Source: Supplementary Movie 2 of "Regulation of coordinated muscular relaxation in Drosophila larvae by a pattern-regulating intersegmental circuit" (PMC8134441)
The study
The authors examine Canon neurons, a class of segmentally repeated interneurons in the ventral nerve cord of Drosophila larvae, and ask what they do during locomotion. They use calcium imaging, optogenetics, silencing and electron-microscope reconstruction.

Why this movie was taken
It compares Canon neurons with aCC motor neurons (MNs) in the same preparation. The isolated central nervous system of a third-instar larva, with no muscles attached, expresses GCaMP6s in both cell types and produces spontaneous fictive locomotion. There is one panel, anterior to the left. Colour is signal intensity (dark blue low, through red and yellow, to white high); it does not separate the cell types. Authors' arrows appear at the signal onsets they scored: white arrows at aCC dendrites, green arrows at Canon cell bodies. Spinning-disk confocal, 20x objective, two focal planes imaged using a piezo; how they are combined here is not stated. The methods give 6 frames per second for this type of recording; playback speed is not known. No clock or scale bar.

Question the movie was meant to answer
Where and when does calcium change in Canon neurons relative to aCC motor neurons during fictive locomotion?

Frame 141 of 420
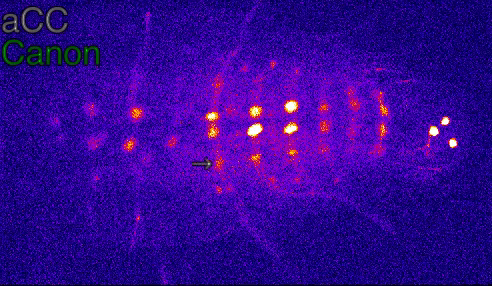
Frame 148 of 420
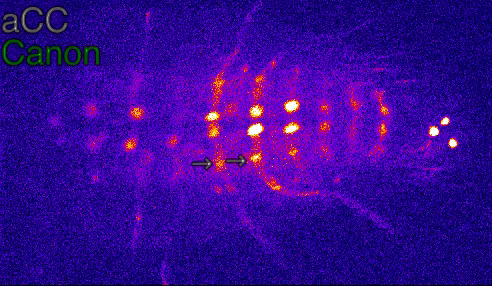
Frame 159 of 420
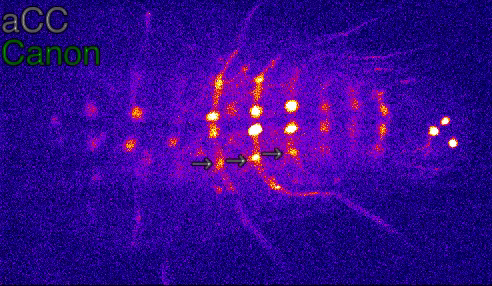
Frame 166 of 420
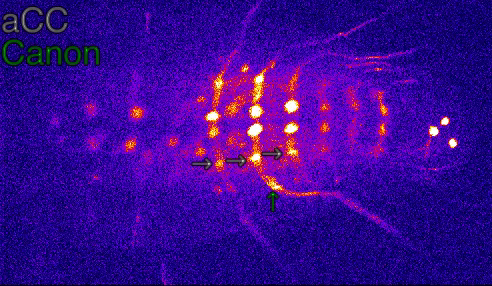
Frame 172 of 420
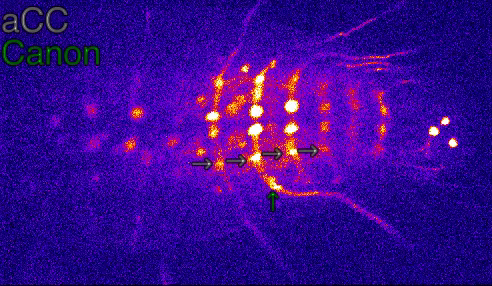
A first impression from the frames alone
Canon cell bodies hold calcium much longer than aCC cell bodies in a soma-to-soma comparison. The scored comparison sets Canon cell bodies against aCC dendrites, so slow somatic clearance could explain the Canon persistence. Some aCC cell bodies are not fully clipped and allow a like-for-like test. The second-segment aCC soma on the unscored side goes from partly to fully saturated during its burst and has dropped back by about frames 250-274. The dimmer fourth-segment somata rise around frames 191-231 and are near their starting level by about 298. The first two Canon somata are still at or near the top of the range at 274 and stay above their pre-wave level at 412. If indicator handling is similar, Canon neurons fire longer or take in more calcium than aCC. Differences in soma size, expression level and calcium buffering remain possible.

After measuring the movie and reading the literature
Canon cell bodies lag their own nerve fibres
In the one recording that allows the comparison, calcium glow in these fly larval interneurons' cell bodies outlasts that in motor neuron cell bodies, but the interneurons' own branches dim sooner, so the lingering glow is more likely a property of the cell body and the sensor than a sign of longer firing.

Canon neurons are interneurons that switch on behind the motor wave when a larva crawls backward. The first reader noticed that Canon cell bodies stay bright longer than aCC motor neuron cell bodies and suggested longer firing or more calcium entry.

What cannot be tested comes first: no recording here gives spike duration or a matched short stimulation, so any cause is inferred. The soma comparison rests on one preparation and one wave.

The observation holds there. After removing repeats and blurred images and undoing the colour scale, 7 of 7 Canon somata are above half height for 19-30 unique images and 6 of 6 usable aCC somata for 11-19, so the ranges touch. Five Canon somata are heavily clipped; two weakly clipped ones still last 22 and 24. Less clipped Canon edge pixels give only 15-18, mixed with neuropil, and aCC somata sit on their own dendrite stripe.

The firing interpretation fits the rest of the Canon cell poorly. In Movie 1, which has no motor neuron label, 5 of 5 somata last 36-52 frames in both waves, and neurites chosen on early activity last 26-28. Choosing pixels late, by similarity to the soma, by variability or by fixed boxes gives 24-34; all eight such measures are shorter than the pooled somata (45 and 41) in both waves. In Movie 2, 6 of 6 patches that I infer to be Canon arbors last 11-14 images, like aCC dendrites at 12-16. In the Movie 5 control, with a faster membrane-tethered sensor, 4 of 4 somata last 14-18 frames, with no long tail.

Some measurements go the other way. In Movie 2 one posterior neurite and two faint axon lines last 17-18 images, and two posterior neurite sites are still half up at frames 298-316. In Movie 5 longitudinal tracts, at 16-24 frames, outlast the somata. Canon activity modestly longer than aCC activity is therefore not excluded.

The best account is slow clearance in the cell body, slow reporting by soluble GCaMP6s, or both; Movie 5 changes sensor speed and location together. Why aCC somata look faster is open.

The source paper already plots the slow Canon tail beside narrow aCC peaks (Fig. 1c), from Canon somata and aCC dendrite sites. Its Fig. 6g and Supplementary Fig. 7a show narrow Canon peaks. A review expects slower somatic decay from larger volume. What remains is a new instance of a known effect, and a caution against reading Canon soma persistence as firing duration.

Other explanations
R1. Canon neurons fire longer than aCC (first reader): 0.15 as the main cause. For: longer soma signal; 17-18 images in some Canon fibres against 12-16 in aCC dendrites; the paper argues for long Canon-mediated action. Against: 6 of 6 arbor patches at 11-14, 8 of 8 neurite measures shorter than somata in Movie 1, no tail with CD4::GCaMP6f in 4 of 4 somata. A modest excess is not excluded.
R2. Display clipping stretches Canon width: contributes; 0.1 as the main cause. For: 65-94% clipping in 5 of 7 somata, edge pixels at 15-18. Against: 2 of 2 weakly clipped somata last 22-24; Movie 1 somata with at most 12-14% clipping last 38-46 frames.
R3. aCC 'soma' traces are mixed with the overlapping dendrite stripe and so look brief: likely contributes, 0.5 (not exclusive of the others). For: segment-4 decay matches its neighbours. Against: segment-2 and segment-6 somata decay somewhat more slowly than their stripes.
R4. Drift, focus or bleaching: 0.02. Sub-pixel drift; blurred images isolated and interpolated; arbors in the same images return to baseline.

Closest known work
Nearest: PMC8134441 (source, opened): Fig. 1c already shows slow Canon decay against aCC. Left as new: the soma-to-soma check, and the same cells' neurites falling sooner than their somata.
PMC6664352 (opened, passages): review; somatic decay constant should be larger (about 150% of proximal dendrite) because of larger cytosolic volume, and GCaMP6s is slower than GCaMP6f. Same principle; mammalian neurons, much shorter times.
PMC2262942 (opened, passages): GCaMP2 and membrane-targeted CD4 fusion; the indicator decays about twice as slowly as calcium. No fly neurons; no soma-neurite comparison in the passages read.
PMC4637366 (opened, passages): fictive locomotion imaging in larvae; regarded its signals as slow relative to the indicator. No Canon.
PMC6572865 (opened, passages): origin of the CD4::GCaMP6f line; other interneurons.
PMC4559423 (opened, passages): GVLI timing against aCC by peaks, not decay.

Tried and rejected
Drift, focus and bleaching as cause: rejected. Clipping as only cause: rejected. Early-window pixel choice as the reason for short neurites: re-tested with late, covariance, variability and fixed-box masks; neurites lengthened to at most 34 frames but stayed shorter than somata. Soma-edge pixels as an unclipped substitute: 15-18 images, ambiguous, and against a very long Canon signal. Segment-2 lower and segment-3 aCC somata: too clipped. TeTxLC half of Movie 5: not used, synapses blocked. Movies 3 and 4 not opened (behaviour, muscle). Searches found no fly paper on this compartment difference.

